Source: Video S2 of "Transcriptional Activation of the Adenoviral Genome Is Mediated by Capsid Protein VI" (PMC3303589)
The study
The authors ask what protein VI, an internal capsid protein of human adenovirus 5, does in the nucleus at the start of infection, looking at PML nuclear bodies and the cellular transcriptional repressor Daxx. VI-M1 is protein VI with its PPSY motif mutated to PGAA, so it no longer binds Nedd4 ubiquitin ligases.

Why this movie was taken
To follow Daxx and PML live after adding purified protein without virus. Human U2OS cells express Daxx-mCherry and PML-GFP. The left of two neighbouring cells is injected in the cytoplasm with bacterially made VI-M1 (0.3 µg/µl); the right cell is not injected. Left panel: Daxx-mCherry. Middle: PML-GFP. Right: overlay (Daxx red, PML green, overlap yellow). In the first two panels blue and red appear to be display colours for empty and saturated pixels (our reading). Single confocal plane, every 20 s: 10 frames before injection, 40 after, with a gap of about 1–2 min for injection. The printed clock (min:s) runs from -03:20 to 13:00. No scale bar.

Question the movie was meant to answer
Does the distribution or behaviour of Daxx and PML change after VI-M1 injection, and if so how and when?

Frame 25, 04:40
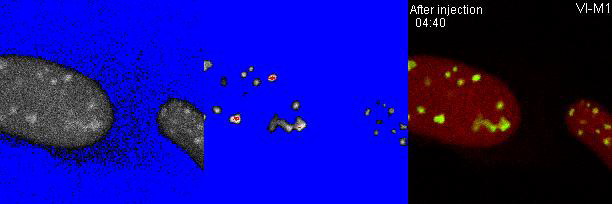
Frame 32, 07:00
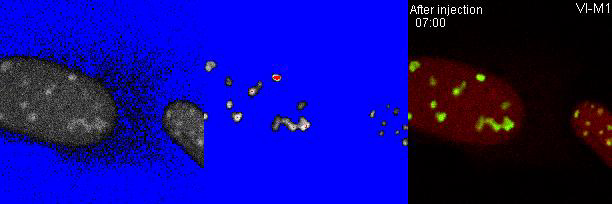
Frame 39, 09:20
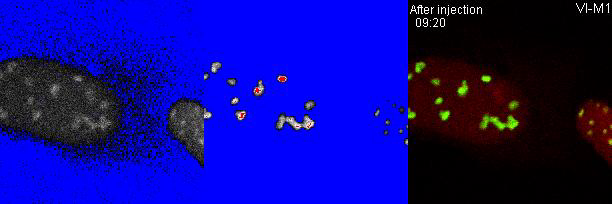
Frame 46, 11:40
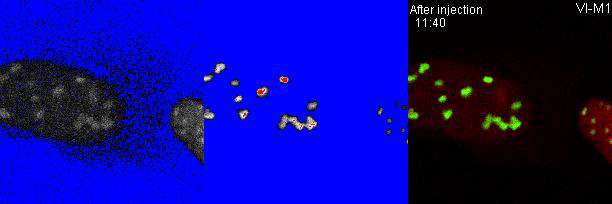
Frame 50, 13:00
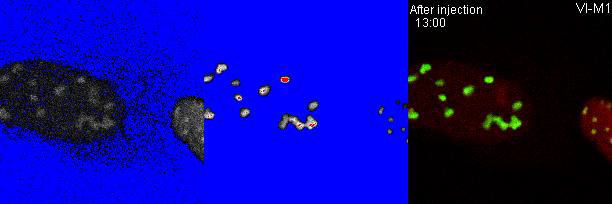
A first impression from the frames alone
A Daxx patch without PML appears where Daxx was originally poor: contrast inverts as the nucleoplasm drains. Seen: before injection this area is darker than the nucleoplasm. After injection it gradually loses contrast, cannot be made out around frames 22-31, and then returns as a diffuse elongated band brighter than its surroundings, with no PML-GFP counterpart. The notes report that its own brightness falls slightly. Inference: this inversion needs no recruitment. A compartment that partly excludes soluble Daxx but holds some slowly leaving Daxx would look dark while the soluble pool is high and bright once that pool is gone. This would reveal a Daxx pool at or around a nucleolus, or in condensed chromatin, normally masked by the soluble pool. Active relocation of Daxx to this site remains possible. Nuclear shift and refocusing make the site match approximate.

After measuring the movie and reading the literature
Daxx lingers in nuclear areas once Daxx-poor
In the two filmed cells where adenovirus protein VI drove the repressor Daxx out of the nucleus, areas that first looked Daxx-poor (perhaps nucleoli) ended brighter than their surroundings because their Daxx left more slowly, with no clear gain.

What could not be tested comes first. No movie has a nucleolar marker, labelled protein VI, photobleaching or endogenous Daxx, and no buffer movie is supplied. There is one injected cell per protein. Compartment identity and mechanism are therefore inferences.

What is seen. Daxx-mCherry fills the nucleoplasm and PML bodies and is weaker in a few areas that resemble nucleoli. In the VI-M1 cell the reported patch goes from 0.85-0.90 of nucleoplasm to 2.1, with parity at frames 23-27 and no PML-GFP. Its own brightness falls, about 118 to 47, while nucleoplasm falls 135 to 22. It is left behind, not visibly filled. Landmarks put the old dark core inside the late band. One of two dark areas in this nucleus inverts; the other, at the image edge, does not at fixed pixels.

The VI-wt movie repeats it. Choosing areas only from pre-injection frames, 3 of 3 invert; over both draining nuclei 4 of 5 do, and 4 of 4 late-bright PML-free blobs had been Daxx-poor. The VI-wt late map is the negative of the early map (rho -0.72, none of 116 shifted controls as low). Half-loss comes at 600 s or later in the areas against 280 s in nucleoplasm.

Three comparison nuclei without drainage do not invert (0 of 3). At matched fading, to roughly half, the dark-pixel ratio is 1.28 (VI-wt), 1.06 (VI-M1), 0.69 (delta54) and 0.69 (its neighbour). Ordinary bleaching is thus a poor explanation, although no comparison nucleus faded as deeply as the drained ones.

Against a simple reading: contrast also drops at once after delta54 injection (0.65 to 0.90) and then returns. The early fading of the dark areas is thus not specific to export and may reflect displaced Daxx or refocusing. The straight-line masking test holds in VI-M1 but fails in VI-wt, and the two cells prefer different kinetic models. Small recruitment that offsets loss is not excluded. The VI-M1 whole-map correlation was uninformative.

The first reader's interpretation, unmasking of a slowly leaving pool, is supported for these two nuclei and no wider.

The paper calls Daxx-mCherry exclusively nucleoplasmic and PML-associated, yet Fig 7A shows the patches, unlabelled; 7C plots only onset of loss. The nearest opened paper, PMC4434885, cites MSP58 bringing Daxx to nucleoli. What is left as new is lagging Daxx loss from Daxx-poor areas under protein VI; my eleven abstract-level searches found no report of it. Practical point: PML-free residual Daxx spots in such movies should not be counted as PML bodies.

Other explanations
1. Net recruitment of Daxx by protein VI. Against: absolute signal falls in VI-M1 and peaks at 1.06x in VI-wt. For: the lower VI-wt area stays 82-86 while nucleoplasm goes 122 to 66, and the early contrast loss would fit some Daxx entering dark areas. VI not imaged. About 15%.
2. Bleaching, display scaling or zero clipping. Against: no inversion at matched fading in delta54 or its neighbour; clipping at zero would raise, not lower, dim nucleoplasm (inference). The comparison nuclei fade only to 0.42-0.52, not 0.20, so deeper fading is untested. About 3%.
3. Focus shift. For: a jump at injection, VI-M1 deformation, and contrast loss at once in all three injected cells. Against: the later change is gradual and VI-wt maps align at zero shift. About 4%.
4. Hidden PML body or bleed-through. Against: PML-GFP about 0, prior PML fraction 0-0.01 in late-bright blobs. About 1%.
5. Static red autofluorescence. For: positive intercepts. Against: patch signal keeps falling. About 2%.
6. Identity only: condensed or perinucleolar chromatin rather than nucleolus. Not excluded; Daxx binds condensed chromatin when PML is lost (PMC5386546). About 30%, compatible with retention.

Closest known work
Nearest opened: PMC4434885, which cites Lin and Shih 2002: MSP58 brings Daxx to the nucleolus and relieves its repression. Same: Daxx can reside in nucleoli. Differs: active sequestration by MSP58. Left as new: lagging loss from Daxx-poor areas during protein VI-driven export. The 2002 paper was not opened.
PMC3303589 (opened): the source; visible in Fig 7A, not described.
PMC5386546 (opened): after PML loss Daxx moves to condensed chromatin. Same: PML-free Daxx. Differs: mouse myoblasts, long time scale, relocation.
PMC8629390 (opened): ATRX, Daxx's partner, enriched over rDNA. Differs: no Daxx kinetics.
PMC12295420 (opened): Daxx review, no match for 'nucleol'.
PMC6165600 (not opened; abstract): FRAP of H2B in nucleoli; a lead for slow nucleolar exchange.

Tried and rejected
- Whole-map pre/late correlation in VI-M1: failed (rho -0.13), replaced by landmarks and darkest-pixel tests.
- Same correlation in delta54 is positive (0.58).
- Instant equilibrium at constant partition: rejected, rms 16-40 versus 2-11 for slow or bound pools.
- Straight masking line in VI-wt: overshoots pre-injection (134 predicted, 102 seen), so the reader's linear test fails there.
- PML-mask thresholds differed between cells; repeated with 3, 8 and 12 in a check, same result (VI-M1 1.48, 1.32, 1.30; VI-wt 1.74, 1.80, 1.80; comparison nuclei 0.65-0.84).
- The three VI-wt areas in checks were outlined from the late image; a check instead picks areas from pre-injection frames only, and 3 of 3 invert (two adjacent ones may be one nucleolus).
- S1 neighbour: one dark area drifts 0.80 to 1.04 with focus and field changes, not inversion.
- Script errors; tests rerun in 35 and 38.

